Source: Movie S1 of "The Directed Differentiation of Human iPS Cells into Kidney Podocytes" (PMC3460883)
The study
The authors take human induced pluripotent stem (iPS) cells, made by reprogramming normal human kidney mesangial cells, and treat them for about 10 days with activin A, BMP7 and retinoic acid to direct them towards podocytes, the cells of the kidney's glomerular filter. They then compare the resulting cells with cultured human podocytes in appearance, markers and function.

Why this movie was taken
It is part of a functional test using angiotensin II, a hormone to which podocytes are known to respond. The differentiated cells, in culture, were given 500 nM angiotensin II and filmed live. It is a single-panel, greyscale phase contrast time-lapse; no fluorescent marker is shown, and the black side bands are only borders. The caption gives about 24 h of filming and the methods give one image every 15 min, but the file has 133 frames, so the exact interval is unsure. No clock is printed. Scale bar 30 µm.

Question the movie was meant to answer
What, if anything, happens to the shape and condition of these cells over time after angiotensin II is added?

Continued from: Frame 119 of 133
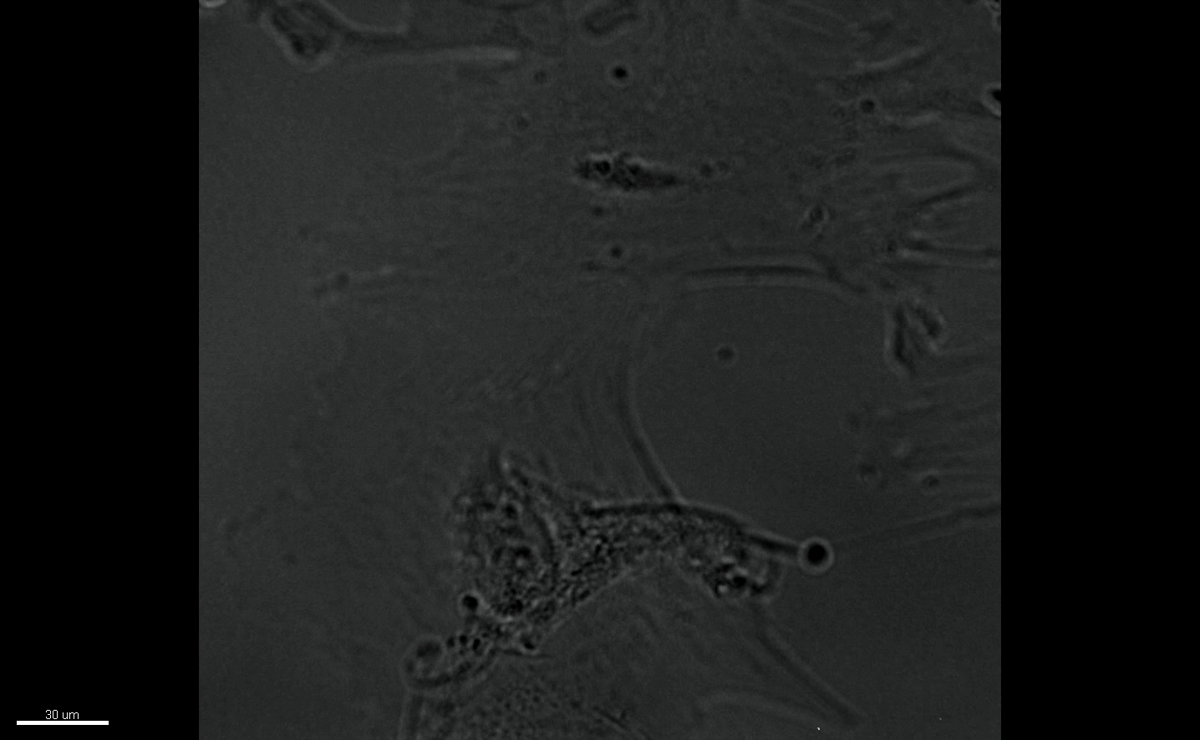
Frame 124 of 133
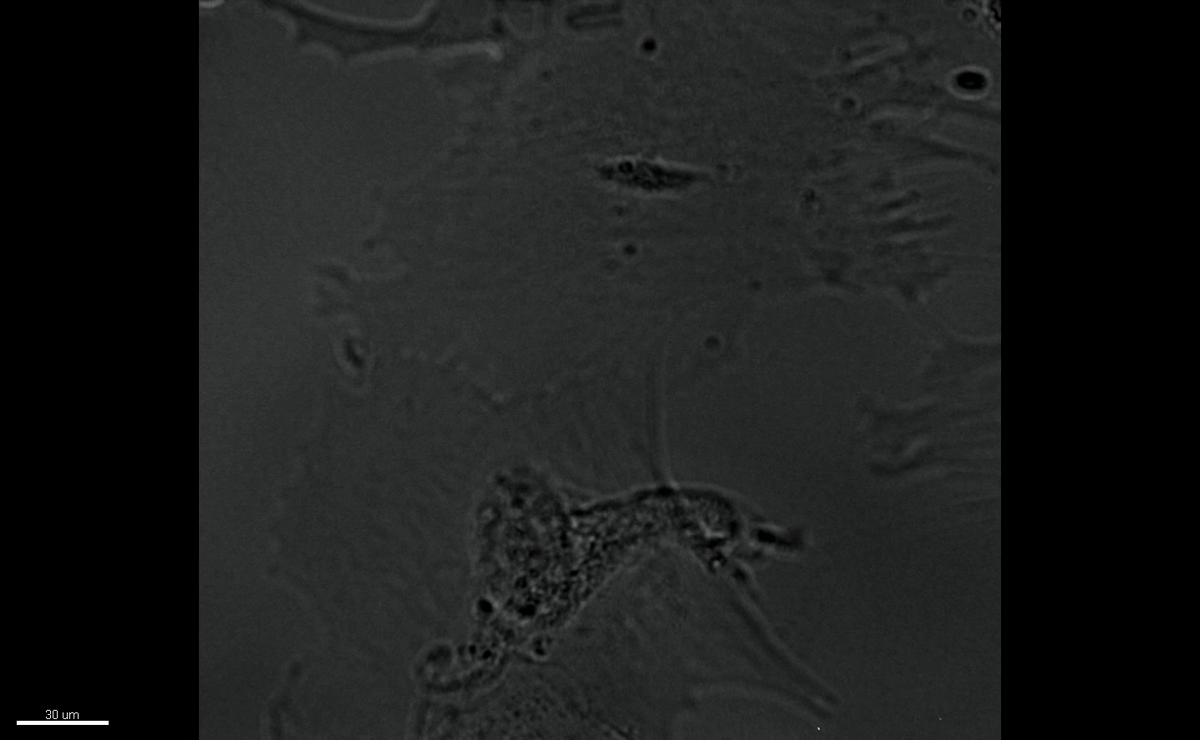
The upper cell spreads a thin sheet across the corner of the enclosed gap, its faint front advancing about 30 µm over roughly 55–75 min. The front reaches an isolated granule that had lain still for hours; as it passes, the granule is drawn about 6 µm back from the edge, as expected if it sticks to the cell and rides rearward actin flow. The thick arched rim disappears progressively from the same corner, so its loss reflects flattening and spreading rather than focus alone, and the cord straightens and moves about 6 µm into the gap.

The dense cell meanwhile loses most of its renewed link and begins shortening that end. The bulb flattens into the narrow process, leaving a thick rod with its tip nearly in place, while the strand to the fibrous neighbour fades to a barely visible trace, partly through softer focus. The rod then shortens and frays as the cell's rounded end draws back several micrometres. Tension probably loosened the outer contact, with partial resorption, so the regained hold was brief. At the other end, the granule ball shifts about 5 µm toward the dense cell, compacting the pair.

The upper cell's outer margin changes from pegs to scallops, then new folds. A beaded line newly crossing the shared sheet may mark overlapping cell edges. Local retraction accompanies spreading, still without general collapse; angiotensin II's role remains unproven.

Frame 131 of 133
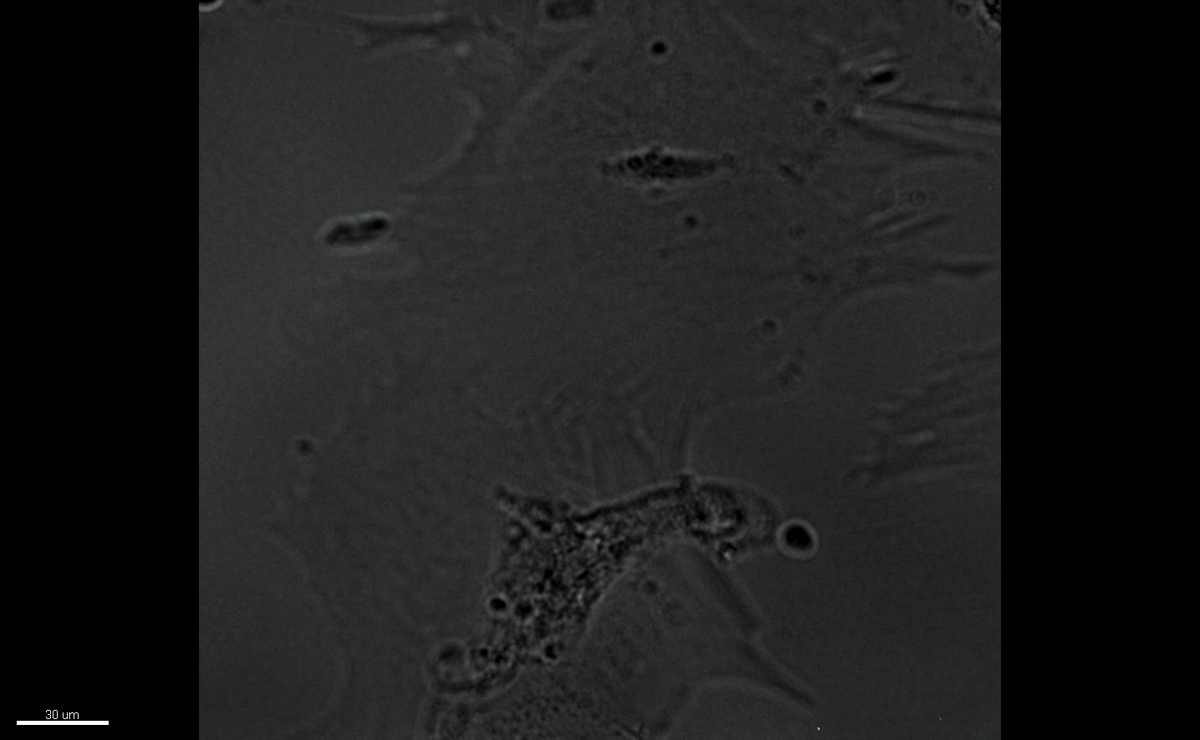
The dense cell stops shortening the end that lost its link and spreads it outward again, so the retraction I described last time was brief. A thin rounded lobe advances roughly 12–15 µm from that end, probably by actin polymerisation. The frayed rod ahead of it stays nearly in place but compacts into a wedge, which still trails a faint thread at first, and then a smooth, phase-dense sphere, as expected when a cytoplasmic remnant loses its anchors and cortical tension rounds it up. The granule ball loses its domed top, draws out a small horn and blends further into the dense cell.

The upper and central cells' cord moves another 9 µm or so into the gap while its far end fades and ribs fan out behind it. The granule that had been drawn rearward now reverses and travels almost 20 µm with the advancing sheet, as does one already inside the upper cell, but the cell's dark granular body moves only about 4 µm. The former ground granule is therefore now attached to or taken up by the cell, and both probably ride cytoplasm or membrane flowing toward the spreading side. On its outer side, a broad lobe folds into a dense spindle.

Over about 75–105 min, spread cells keep remodelling near the end, without general collapse; angiotensin II's role remains unproven.

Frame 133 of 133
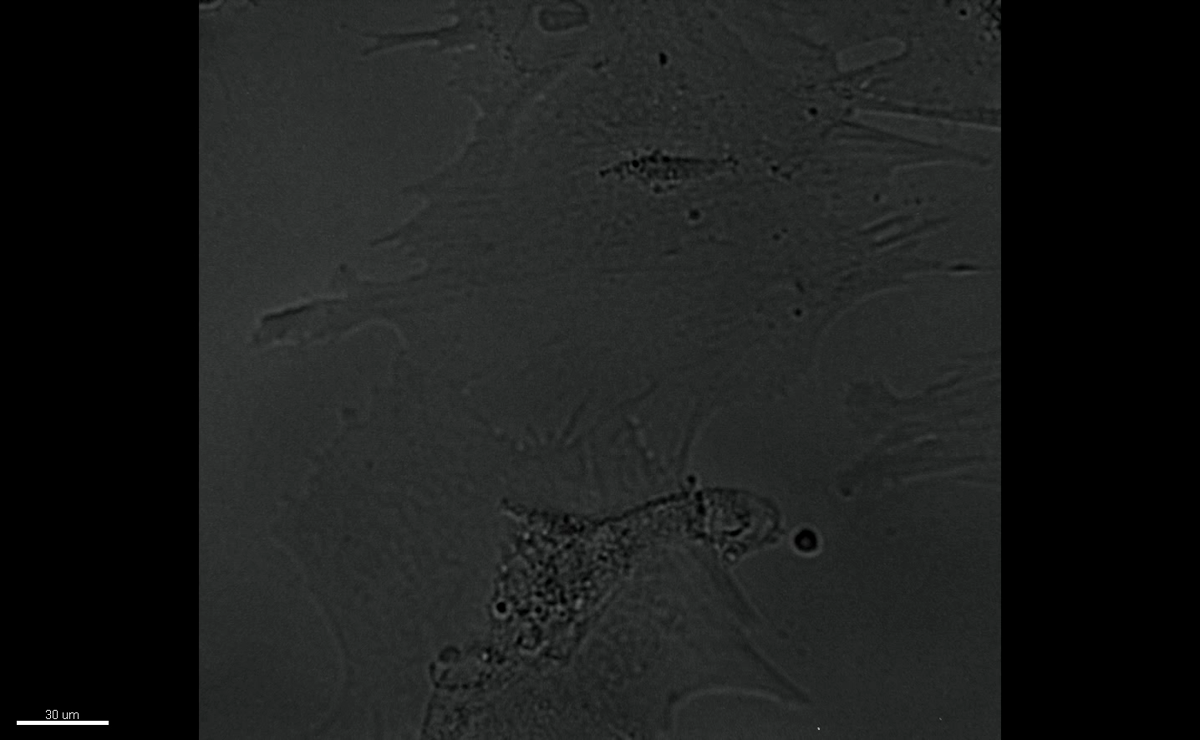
The upper cell is still extending as filming ends. Its outer spindle thins to a short streak and leaves only a tapered point, while about 20 µm farther along the margin a separate pointed edge grows into a broad, flat process reaching about 30 µm into open space, mostly between the last two frames. Actin polymerisation probably drives it; a dark ridge along its edge suggests that the front is already lifting. Smooth concave bays beside it end in tapered points, probably held by remaining adhesions. On the cell's far side, where it meets the fibrous neighbour, another fold opens into a smooth rounded lobe, though which cell owns it is unclear.

Short ribs now fan from a beaded line across the shared sheet, supporting overlapping cell edges, though changed focus helps reveal them. The dense cell keeps its lobe, and its rounded remnant remains separate.

Across the film, local retractions and contact losses are repeatedly offset by spreading; apart from the neighbour that vanished, the main cells stay spread. This argues against sustained general contraction. Without untreated cells or a pre-hormone period, angiotensin II's contribution cannot be separated from ordinary motility.

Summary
Spread, podocyte-like cells set their outline by balancing actin-driven protrusion and adhesion against actomyosin tension. Angiotensin II could shift that balance: in other cultured podocytes it reduced stress fibres and adhesion through the AT1 receptor (PMC6531474), but no pathway was measured here. Times assume 24 h total, or about 33 h at 15 min per frame.

Early on (frames 1–32, to about 6–8 h), the central cell lost bridges and withdrew its upper margin, leaving granules on bare ground. The dense cell then moved toward it (frames 32–53, about 6–13 h), probably by traction along anchored processes. The upper cell's margin bowed into arcs while its free edge ruffled and formed short-lived links. The upper-left neighbour vanished abruptly by frame 75 (13–19 h), and the dense cell's tether then came away from the arch and drew back slowly. From frames 83–90 (15–22 h), a broad sheet joined or overlapped the upper and central cells, and it kept advancing into the enclosed gap, most quickly after frame 117, when its front passed over an isolated granule. The dense cell lost, regained and lost its link to the bulb, then spread again. At the end, the upper cell was still extending.

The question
The movie answers this partly. After angiotensin II, the cells' shapes change continually through local retraction, ruffling, migration, contact loss and re-spreading. Frames 18–32 show retraction, 63 bowed margins and folds, 75 the neighbour's loss, 90–101 and 117–131 sheet expansion, and 133 continued extension. The main cells neither collapse together nor lose their spread bodies, so sustained general contraction is not supported. Their continuing motility suggests they remain alive, but the vanished neighbour and the granule-filled ball leave local injury possible. Whether angiotensin II causes any of this is not answered: there are no untreated cells, pre-hormone period or receptor block, and only a few cells are visible.

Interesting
1. The central cell's granules compact into a vesicle-filled ball that ends up blended with the dense cell (frames 63–133). This could be apposition, engulfment, fusion or stress; I am confident of the association, not its nature. Differently labelled membranes, a lysosome dye and a viability marker would separate these.

2. Cells leave material on the ground, and one isolated granule is later picked up. It holds its place from at least frame 18 to 121, is drawn about 6 µm rearward as the upper cell's thin front passes, then travels almost 20 µm with the sheet by frame 131. I am confident of the movement; whether it was surface-bound or engulfed, and what it was, are guesses. Podocytes can release migrasomes, and in other cells migrasomes can be taken up by neighbours (PMC9023195), but debris would look alike. Membrane labelling, tetraspanin staining and electron microscopy could test it.

3. Single strands often fail, whereas the broad shared sheet lasts from about frame 90 while free edges keep folding. Contact area or junctions may stabilise spreading; I am moderately sure of the pattern, from only one cell pair. Live actin and paxillin imaging, junction staining and traction microscopy, with and without angiotensin II or an AT1 blocker, would test this and any hormone effect.

